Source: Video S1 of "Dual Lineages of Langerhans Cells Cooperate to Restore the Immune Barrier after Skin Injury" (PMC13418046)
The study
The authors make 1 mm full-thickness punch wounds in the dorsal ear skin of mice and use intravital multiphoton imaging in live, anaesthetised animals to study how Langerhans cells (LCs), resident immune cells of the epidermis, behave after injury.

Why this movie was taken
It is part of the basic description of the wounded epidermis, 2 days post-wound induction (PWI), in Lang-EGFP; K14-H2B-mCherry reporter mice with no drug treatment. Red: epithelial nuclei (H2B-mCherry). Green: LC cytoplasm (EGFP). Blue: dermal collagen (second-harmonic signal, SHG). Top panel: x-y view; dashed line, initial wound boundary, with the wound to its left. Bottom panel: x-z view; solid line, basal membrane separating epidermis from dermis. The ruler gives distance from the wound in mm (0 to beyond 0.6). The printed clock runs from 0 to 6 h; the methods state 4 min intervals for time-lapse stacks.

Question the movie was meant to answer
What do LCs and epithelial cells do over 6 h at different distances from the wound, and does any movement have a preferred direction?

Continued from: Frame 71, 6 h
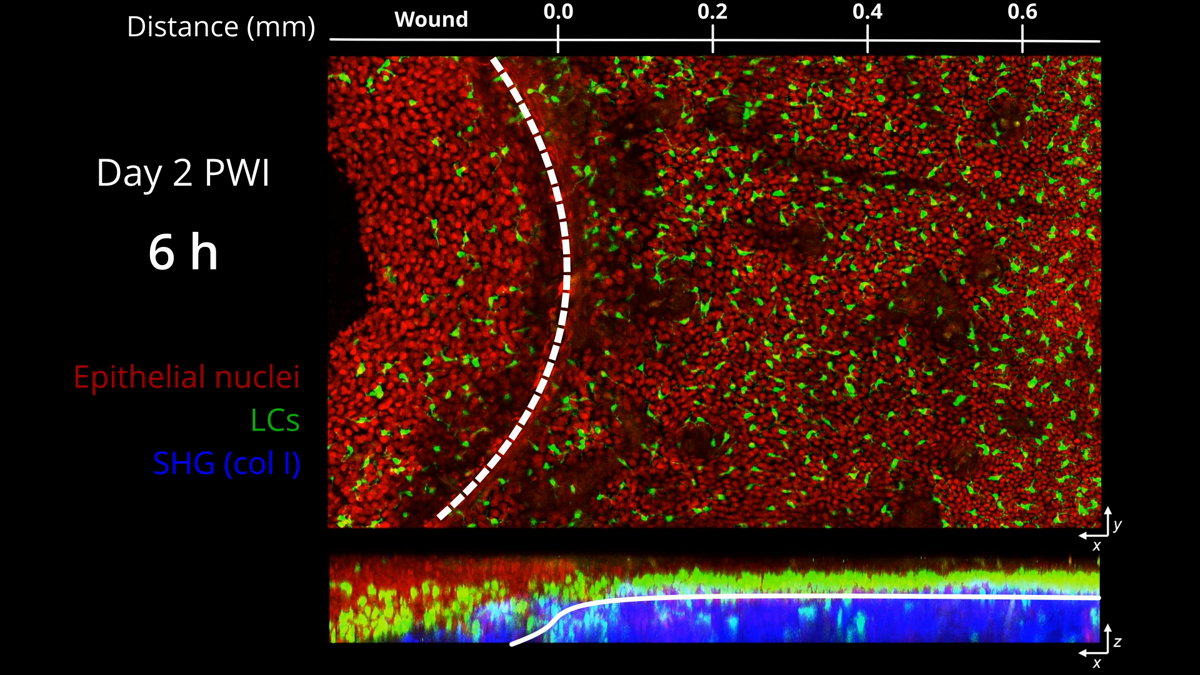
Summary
Two days after wounding, keratinocytes migrate toward the wound as a slow, coordinated sheet, and LCs travel with them. In the new epithelium, nuclei followed for the whole 6 h move a median of about 18 µm, or 3 µm per hour, and 99% move inward. The speed is similar in every hour, and the tracks converge on the wound. LCs there move a similar distance, with 86% going inward. Movement fades with distance: about 6 µm for nuclei within 0.2 mm of the boundary, 1–3 µm at 0.3–0.4 mm and almost none beyond 0.5 mm, where LCs keep their spacing and their layer above the basement membrane.

LCs are not only passengers. Wound-side LCs remodel their dendrites throughout and, over 2 h, shift about 10 µm relative to nearby nuclei, against 3 µm for nuclei relative to each other. The number of LCs seen in the new epithelium rises from about 60 to about 74, while the first 0.12 mm outside loses about ten.

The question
The movie answers the question. Distance matters, and the preferred direction is toward the wound, for both cell types. On average LCs in the new epithelium advance as fast as local keratinocytes, which fits carriage by the sheet with less directed LC crawling added. The same measurement in the control halves of two companion movies also shows nuclei moving inward near the wound and hardly moving far away. Shared direction does not prove that keratinocytes pull LCs; both could follow the same cue. No wave of distant LCs arrives.

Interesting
1. LCs follow the sheet but change neighbours. They may loosen their hold on keratinocytes: in mouse wounds, migrating keratinocytes lose E-cadherin and adherens junctions (PMC4660216). Confidence is moderate, because the depth of each cell is unknown. Joint 3D tracking of LCs and nuclei, with keratinocyte migration blocked, would test how much LC movement depends on the sheet.

2. The visible border of the uncovered gap stays within about 3 µm, while cells behind it advance nearly 20 µm. The sheet may slide beneath a fixed edge or scab, or crowd and thicken behind it. In the depth view, LC signal in the most wound-ward 40 µm roughly doubles, which fits advance below the surface. In scratch wounds, only basal keratinocytes migrate while suprabasal cells stay in place (PMC7723264). Confidence is low to moderate. Layer-resolved tracking with a labelled basement membrane would help.

3. EGFP spots below the basement membrane change position between 0, 3 and 6 h more than the LC network above. They could be motile langerin-positive dermal dendritic cells, emigrating LCs or autofluorescent cells. In uninjured mouse ear, dermal dendritic cells crawl at several micrometres per minute while LCs are sessile (PMC2583051). Confidence is low. CD103 and EpCAM staining, spectral controls and photoconversion of epidermal LCs would separate these.

